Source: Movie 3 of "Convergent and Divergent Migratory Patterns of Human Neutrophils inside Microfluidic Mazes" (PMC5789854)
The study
The authors load neutrophils from healthy human blood into devices whose mazes of orthogonal channels end in chemoattractant reservoirs, and track how cells move in gradients of LTB4, fMLF, C5a or IL-8, alone or combined.

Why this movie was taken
It tests a combination, LTB4 100 nM with C5a 1 nM, both supplied from the same reservoir. One maze is shown, in greyscale; no cell marker is mentioned. The maze is 550 by 350 µm, with channels 10 by 10 µm in cross-section and nodes 50 µm apart; its long axis, the gradient direction, runs horizontally. Cells start in a main loading channel at one end; the reservoir is at the other. The ends are not labelled; the layout suggests loading channel left, reservoir right. 10X objective, 37 °C. The printed clock runs from 0 to 180 min over 91 frames, about 2 min per frame. No scale bar.

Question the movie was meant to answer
With both chemoattractants present, how many neutrophils enter the maze, what paths do they take, and where do they end up?

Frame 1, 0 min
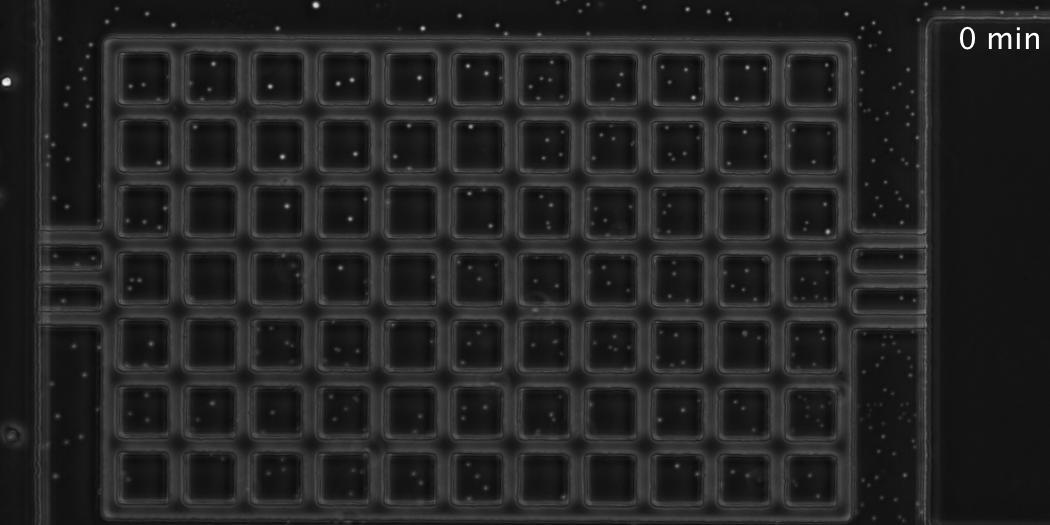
Human neutrophils are about to choose routes through a maze that links their loading channel, probably on the left, to a chemoattractant reservoir, probably on the right. Three short passages at each end join these to a grid of channels around square pillars. At 10 by 10 µm in cross-section, the channels are about as wide as a neutrophil, so a migrating cell must fill and squeeze along them.

LTB4 and C5a diffusing from the reservoir should form a gradient. Neutrophils sense them through G-protein-coupled receptors, BLT1 and mainly C5aR1, which in other work polarise the cell: Rac-driven actin pushes the front and Rho-driven myosin contracts the rear. Activated neutrophils can also release LTB4 and recruit others. C5a can outrank LTB4 as an "end-target" signal, so the test is whether the pair draws in more cells, straightens their paths or holds them at the source.

Migration through the maze has not visibly begun. The channels show no clear polarised cells, although a faint irregular object near the centre could be a cell or debris. A rounded body in the loading channel is probably a waiting neutrophil. The many small specks lie within pillars and surrounding walls, where cells cannot crawl, so I do not count them as neutrophils. The gradient itself is invisible here.

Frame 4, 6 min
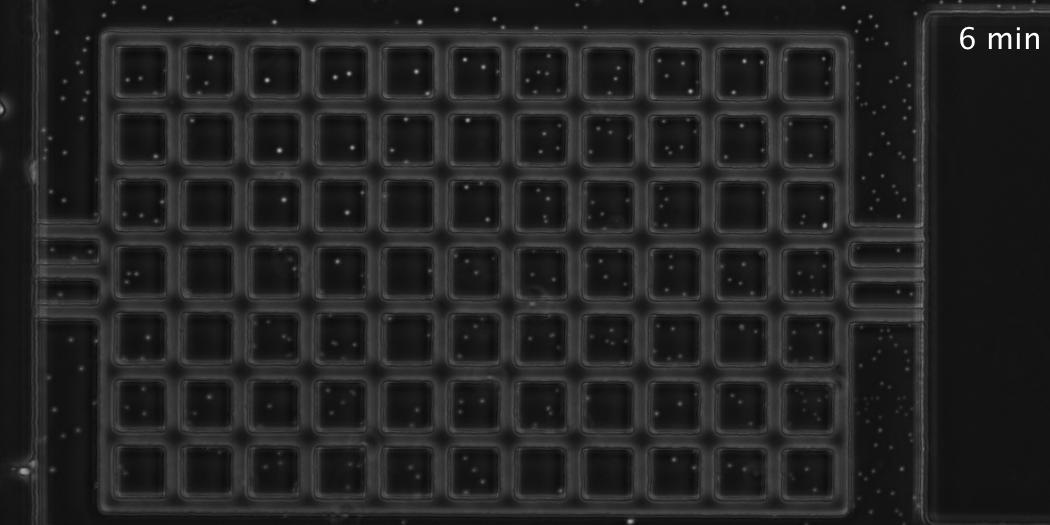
Neutrophils are becoming active in the loading channel, but none has visibly entered the maze. Over these 6 min, the compact bodies seen there give way to elongated and irregular cells that change place between frames. By 6 min, one lies flattened along the maze-side wall about 50 µm from the nearest entrance, and another, with uneven projections, sits against the same wall farther away.

This fits cells adhering and polarising, probably through integrin attachment and actin-driven protrusion. Chemoattractant leaking through the entrance passages could be priming them, but contact with the surface alone can also make neutrophils spread, and residual flow could carry loosely attached cells. At 2 min spacing I cannot follow each one confidently, so directed chemotaxis is not yet shown.

These cells strengthen the case that the loading channel is on this side. The faint object near the maze centre keeps its place relative to the pillars, so it is more likely debris than a migrating neutrophil.

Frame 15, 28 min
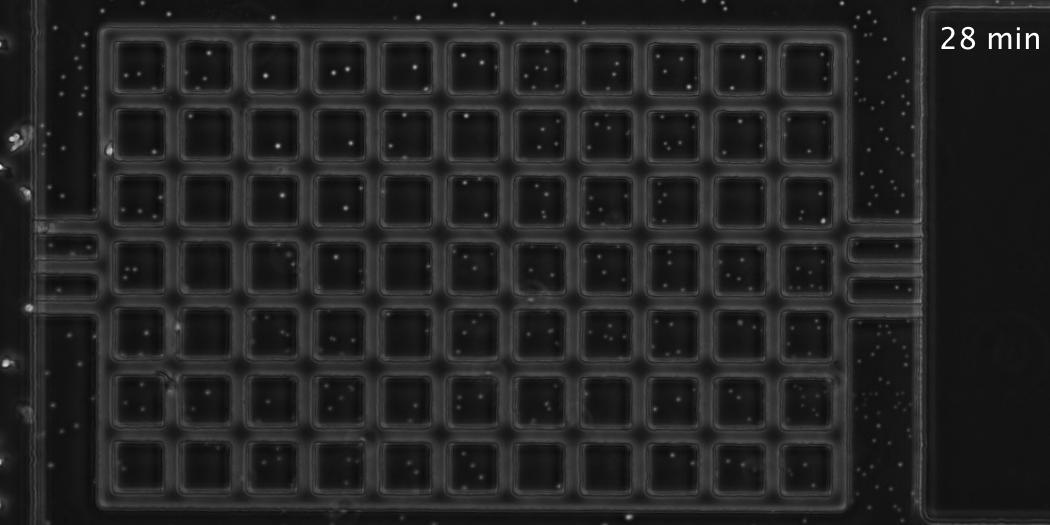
Neutrophils have now entered the maze, which settles that the loading channel is on this side, and they spread sideways about as much as they advance. Cells gather near the entrances by 16 min, with a faint one apparently in the lowest passage. By 20 min several elongated cells are inside, some already well to the side of the entrances. At 24 and 28 min cells occupy channels around the first pillars, but none is visibly past the second cross-channel, and none has reached the reservoir. At 28 min another cell is in the top passage and more wait outside, so recruitment continues.

Confined cells probably push forward by actin growth against the walls. Cross-channels run at right angles to the gradient and offer little directional cue, so the detours may reflect a shallow gradient, persistent crawling or neighbours' signals. The cell in the first cross-channel at 28 min could be a newcomer or one turning back; the time gaps hide which.

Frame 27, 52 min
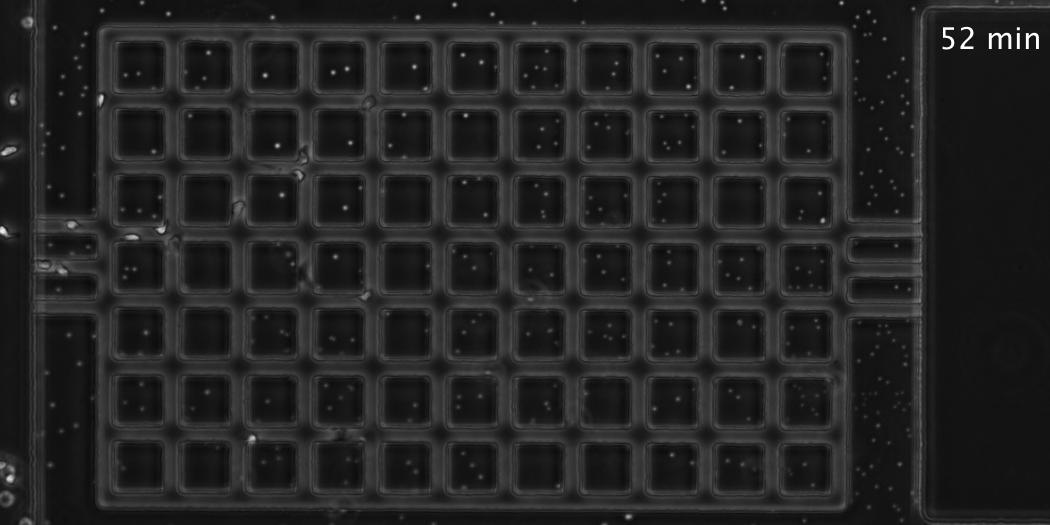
The neutrophils now have a net drift toward the reservoir, as recruitment continues. From a few cells around the first pillars, the population grows to roughly a dozen in the maze and its entrance passages by 52 min. The leaders reach the third cross-channel by 32 to 40 min and the fifth by 52 min, just over a third of the way. None has reached the far end.

That front advances about 6 µm/min, slower than typical neutrophil crawling, as expected if detours consume distance. Some cells run along the outer edges and into the loading-side corners, so guidance is still loose. Several stretch well beyond a cell diameter, at 36 and 44 min for instance, probably because the front extends before myosin retracts the rear.

By 52 min cells follow closely in the top and middle passages. LTB4 relay could draw in followers, but so could shared entrances and a strengthening gradient; this movie cannot separate these.

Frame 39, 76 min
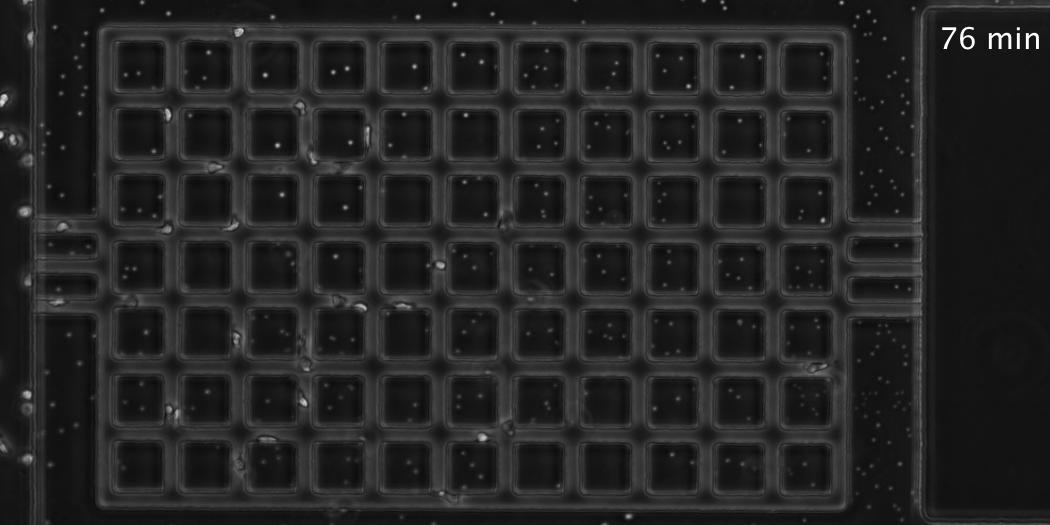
Recruitment is outpacing directed advance: the neutrophils in the maze and its entrances have roughly doubled to about two dozen by 76 min, with more along the loading-channel wall. They now occupy every row, but most remain in the loading-side half, at or before the seventh cross-channel. Rightward drift therefore still competes with lateral wandering, as expected if the gradient guides decisions at junctions only weakly.

One cell breaks away from this pattern. A neutrophil appears near the ninth cross-channel at 68 min, past the tenth at 72 min and between the eleventh and the far edge at 76 min. If these are the same cell, it covers nearly 30 µm/min of channel, fast for a neutrophil, so the slow front noted earlier reflected detours more than weak motility. It has also stepped sideways, ending one row off the exit passages; no arrival in the reservoir is visible. Stronger receptor signalling, weaker competition from neighbours' LTB4, or chance turns could explain its lead.

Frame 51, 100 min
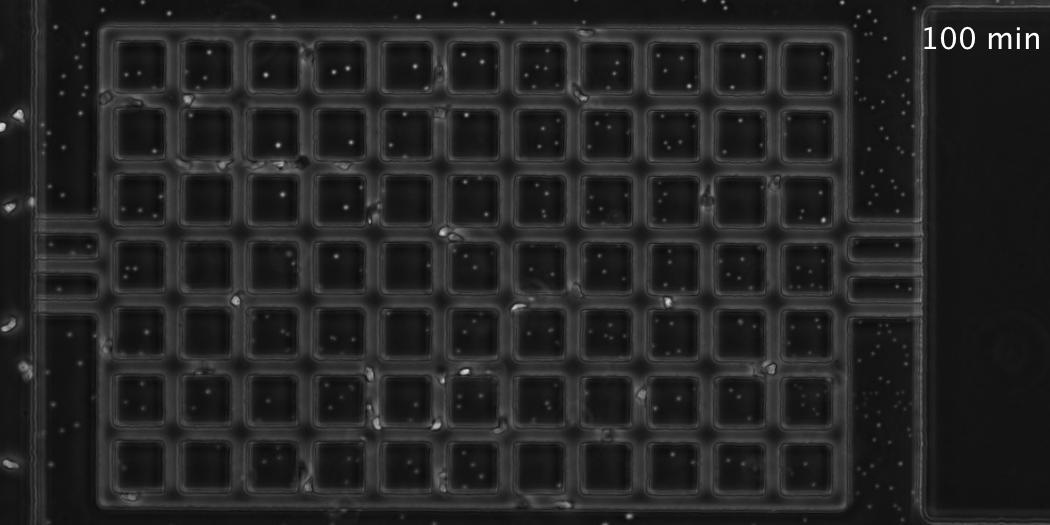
The neutrophil population is spreading deeper into the maze, yet a lead does not guarantee an exit. By 100 min nearly 40 cells occupy the channels, about 13 of them at or beyond the seventh cross-channel, where there were only a few at 76 min.

The fast leader probably reaches the far edge by 78 min, below the exits, then crawls on at about 20 µm/min into a corner away from them by 82 min. At 84 min a neutrophil lies back along the outer edge near the eleventh cross-channel, and at 88 min one lies within that cross-channel, so the leader probably turned around, though identity is uncertain at these speeds. No cell is visible in the exit passages. Near the source a shallow gradient or partly occupied, desensitised receptors could weaken directional choice; persistent crawling past an unattractive junction is another explanation.

Entry continues through the interval, with neutrophils in the middle passage at 94 min and the lowest at 98 min. The passages look empty at 96 and 100 min, but a cell can cross one within about 2 min, so an empty frame is not a pause. At 100 min several neutrophils line one channel, compatible with LTB4 relay or simply a shared route.

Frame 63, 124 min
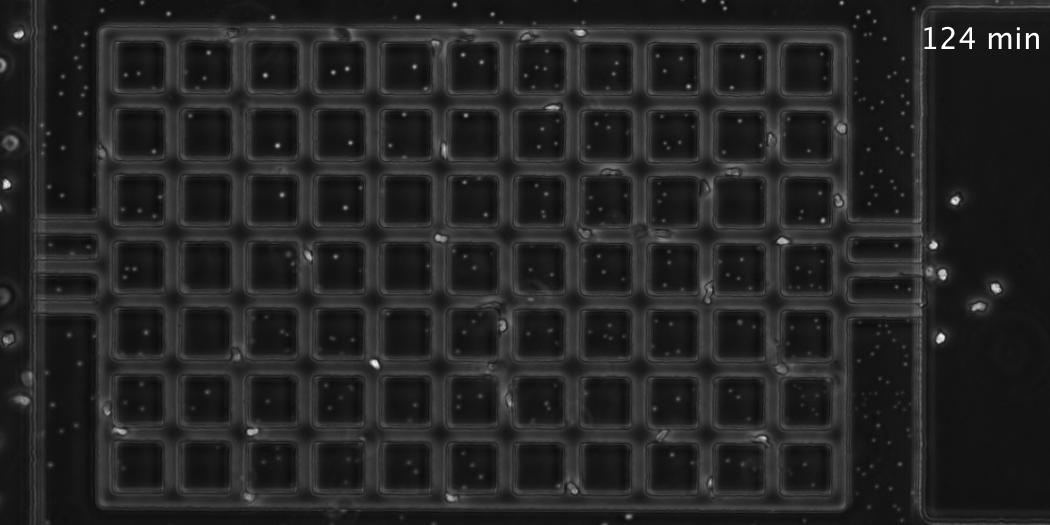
The neutrophils are now completing the journey: the first is in the reservoir by 106 min, and arrivals then come in a burst. A cell at the maze-side mouth of the middle exit at 104 min is probably that pioneer, crossing at nearly 30 µm/min. A second emerges from the top exit by 116 min; by 120 min others stretch along the middle and lower exit passages, and by 122 min about seven neutrophils lie beyond them.

The burst draws on a larger supply, as about 22 of the nearly 40 cells in the maze now occupy the seventh cross-channel or beyond, against about 13 at 100 min. That stock was already in place by about 110 min, however, so supply alone does not set the timing. Chance convergence on the exits, a changing gradient or LTB4 released by early arrivals could add to it, but nothing here isolates these.

Arrivals are mostly compact and so far stay within about 60 µm of the exits; the pioneer shifts only some 20–30 µm net between 108 and 124 min. This fits end-target arrest by C5a, but also a flat concentration or lost confinement. Entry continues as well, with cells in the entrance passages at 102 min and in several frames from 108 to 114 min.

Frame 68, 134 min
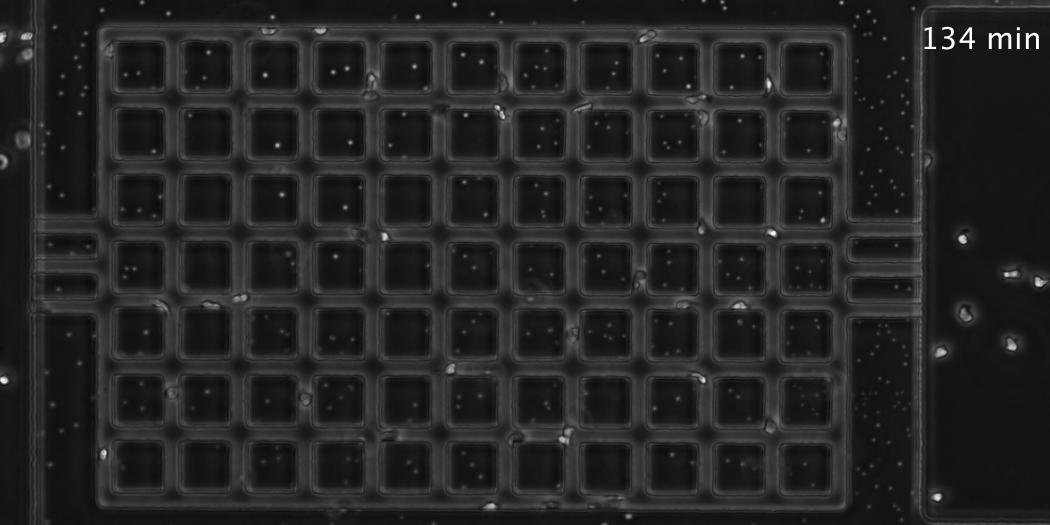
The neutrophils that reached the reservoir keep crawling and spread out, which weakens a strict C5a arrest. Clustered by the exits at 126 min, they lie up to about 90 µm beyond them by 134 min, still changing shape. One probably follows the reservoir wall away from the exits at roughly 15 µm/min from 128 min, and another follows the same wall in the opposite direction from 130 min. Opposite paths along one wall argue for active crawling rather than residual flow. More likely, a nearly uniform attractant keeps the cells motile without direction. None visibly re-enters the exits, but some may have left the view.

The burst tapers. A few more cells cross the top passage between 126 and 130 min, one probably at nearly 20 µm/min, faster than the early front because a straight channel leaves no turns to choose. The exits then look empty through 134 min. Just under 40 neutrophils remain in the maze, and three line up just inside the lowest entrance, so recruitment approximately replaces those leaving.

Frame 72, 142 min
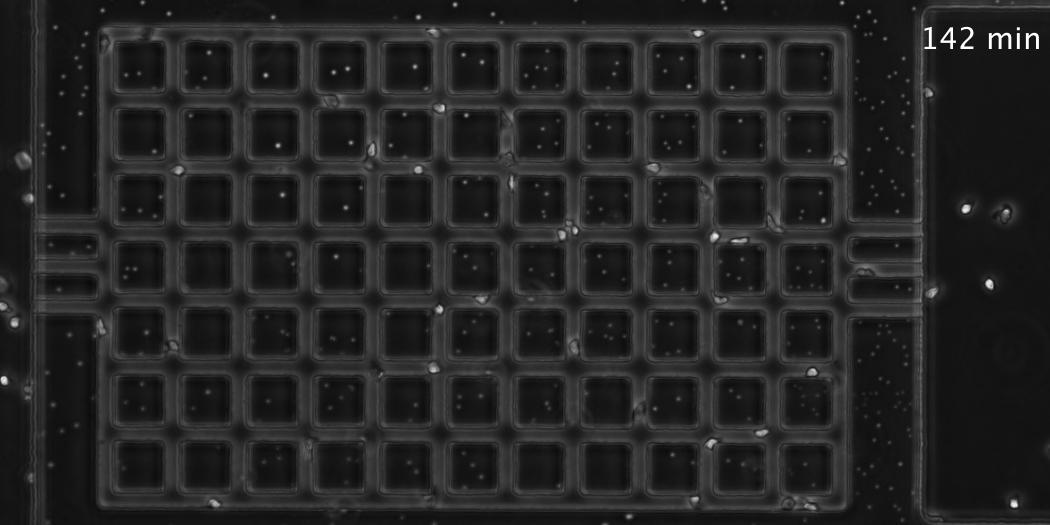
The maze is still full of motile neutrophils, but few cross it: this looks like a lull at both ends. Just under 40 cells remain inside, roughly 20 at or beyond the seventh cross-channel as before, yet nearly all have changed channel. Detours and reversals therefore keep the population turning over without clear net advance. No cell is clearly in an entrance passage from 138 to 142 min, though others wait outside. No arrival is evident, but a neutrophil at the far edge beside the middle exit at 140 min is probably the one inside that passage by 142 min, advancing about 10 µm/min.

Reservoir cells still wander. One wall-following cell covers about 50 µm from 134 to 138 min, then stalls through 142 min, while the one that went the other way rounds the reservoir corner. Another probably crawls back to the wall beside the lower exit by 140 min, without entering it. Such changes of direction and pauses fit unguided motility in nearly uniform attractant better than lasting C5a arrest or steady flow. Some cells appear to leave the view, so counts there understate arrivals.

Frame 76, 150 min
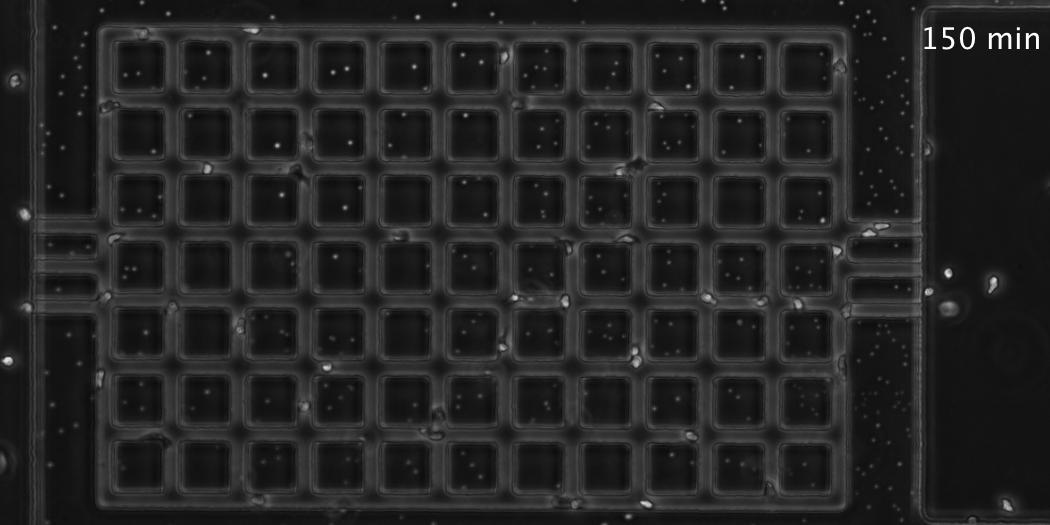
The lull was brief: neutrophils are again entering and leaving the maze. From 144 min cells occupy the top and lower entrance passages, then the middle one at 148 min, and several soon lie just inside. The cell in the middle exit passage nears the reservoir end by 144 min and has probably emerged by 146 min. Another appears there at 148 min, and by 150 min two neutrophils stretch along the top exit.

About 40 cells now fill the maze, slightly more than half at or beyond the seventh cross-channel. Several of these share the channel aligned with the lower exit. Gradient guidance, neighbours' LTB4 or chance could each produce that line-up. Elsewhere cells still turn sideways at junctions.

In the reservoir, the stalled wall-following cell has reversed, crawling about 40 µm back toward the exits. This further supports persistent motility with weak direction over lasting C5a arrest, although the cell beside the lower exit barely shifts.

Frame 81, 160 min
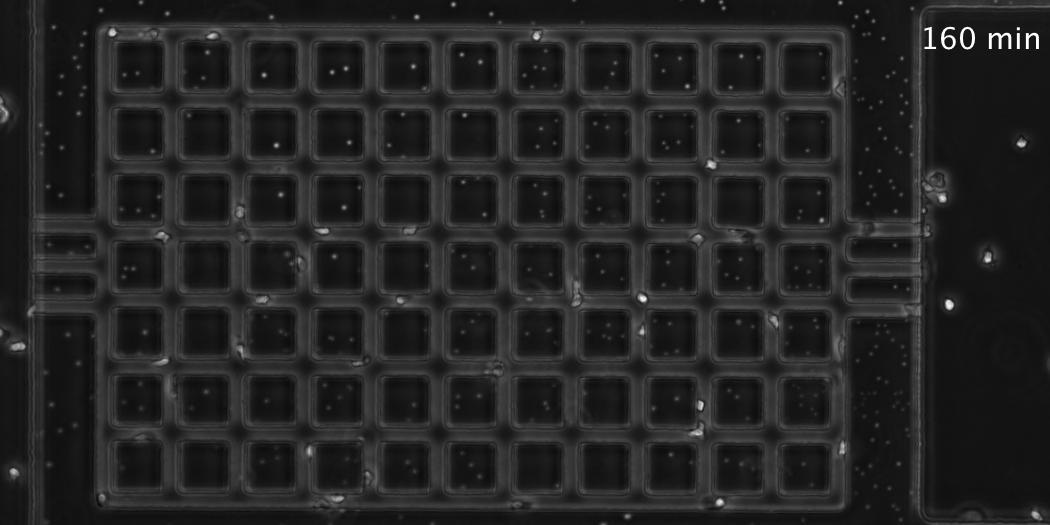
Neutrophils are reaching the reservoir in a second burst, which is drawing down the far half of the maze. The pair in the top exit at 150 min has emerged or reached its mouth by 152 min, when two more stretch along the lower exit, and others follow through the top exit to 160 min. At least five probably complete the journey. About 40 cells still occupy the maze, but slightly fewer than half now lie at or beyond the seventh cross-channel. Newcomers seen in the top and lower entrances at 154 min, and the top again at 158 min, refill the near half.

Arrival may be reversible. A cell inside the reservoir end of the lower exit at 158 min has no plausible predecessor in that passage at 156 min, so it probably came back from just outside, then paused.

Reservoir cells still disperse, but about three gather against the wall above the exits by 160 min. LTB4 signalling between neighbours could cluster them; wall-following and chance meetings could too.

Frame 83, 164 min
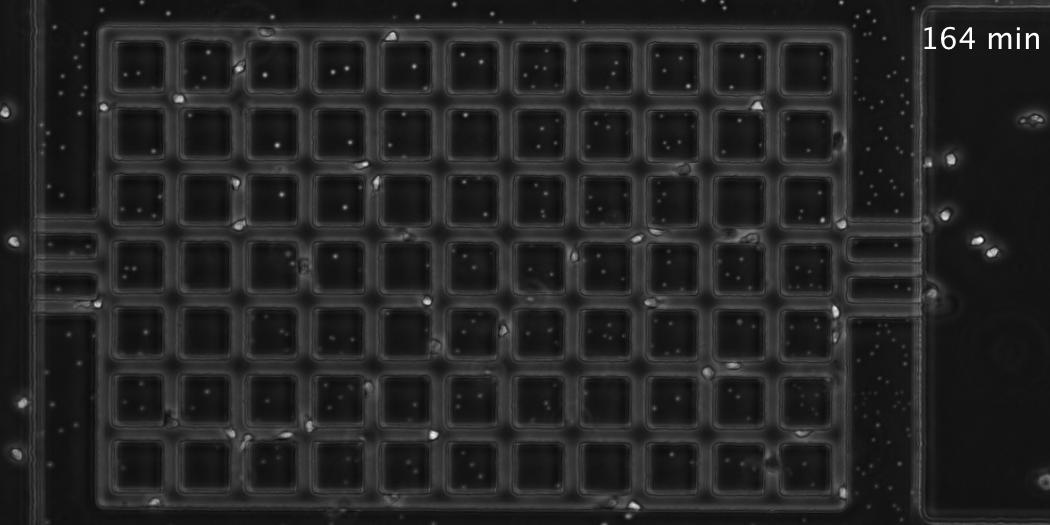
Neutrophils at the reservoir end now appear to be turning back as well as leaving. A cell in the maze-side part of the top exit at 160 min, which had gained no ground since 158 min, has left that passage by 162 min. It probably returned to the maze: a neutrophil appears on the far edge nearby, reachable at about 25 µm/min, while the group at the passage's reservoir end gains no clear member. In the lower exit, the cell that had paused near the reservoir probably crawls back: one lies midway at 162 min, and by 164 min the passage is empty while two cells sit on the maze edge just below its junction. That path implies about 15 µm/min. A newcomer moving forward would have needed roughly 30 µm/min or more to reach the same place, so it is less likely but not excluded. Re-entry would fit weak guidance where attractant is nearly uniform.

The trio against the reservoir wall loosens within minutes, weakening the case for LTB4-driven clustering there.

Recruitment continues as a cell traverses the lower entrance at roughly 12 µm/min. About 40 cells remain inside, slightly fewer than half at or beyond the seventh cross-channel, so entry roughly balances exit.

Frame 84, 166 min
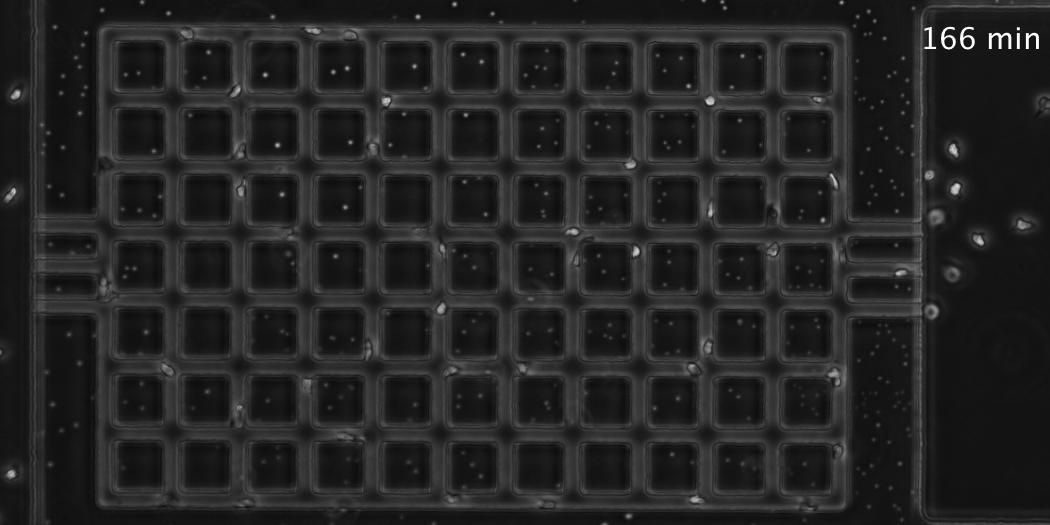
Persistent crawling is overriding any pull toward the reservoir, and one neutrophil is probably re-entering the maze. The middle exit, empty at 164 min, now holds a cell near its reservoir end. The cell that lay just outside could have got there at about 15 µm/min, whereas the nearest maze cells would have needed nearly 40 µm/min. A missed neighbour at another height is possible, so direction remains uncertain.

Inside, the neutrophil beside the top exit probably turned away along the far edge, while the pair below the lower exit probably moved another row away at roughly 20 µm/min. These choices fit front–rear polarity that persists where local attractant differences are small.

Reservoir cells remain motile, one probably covering 30 µm. Three near the exits look rounder and out of focus, so they may sit higher or be loosely attached, which makes arrival counts less certain. Just over 40 cells occupy the maze, with the same near-even split, and the entrances are empty.

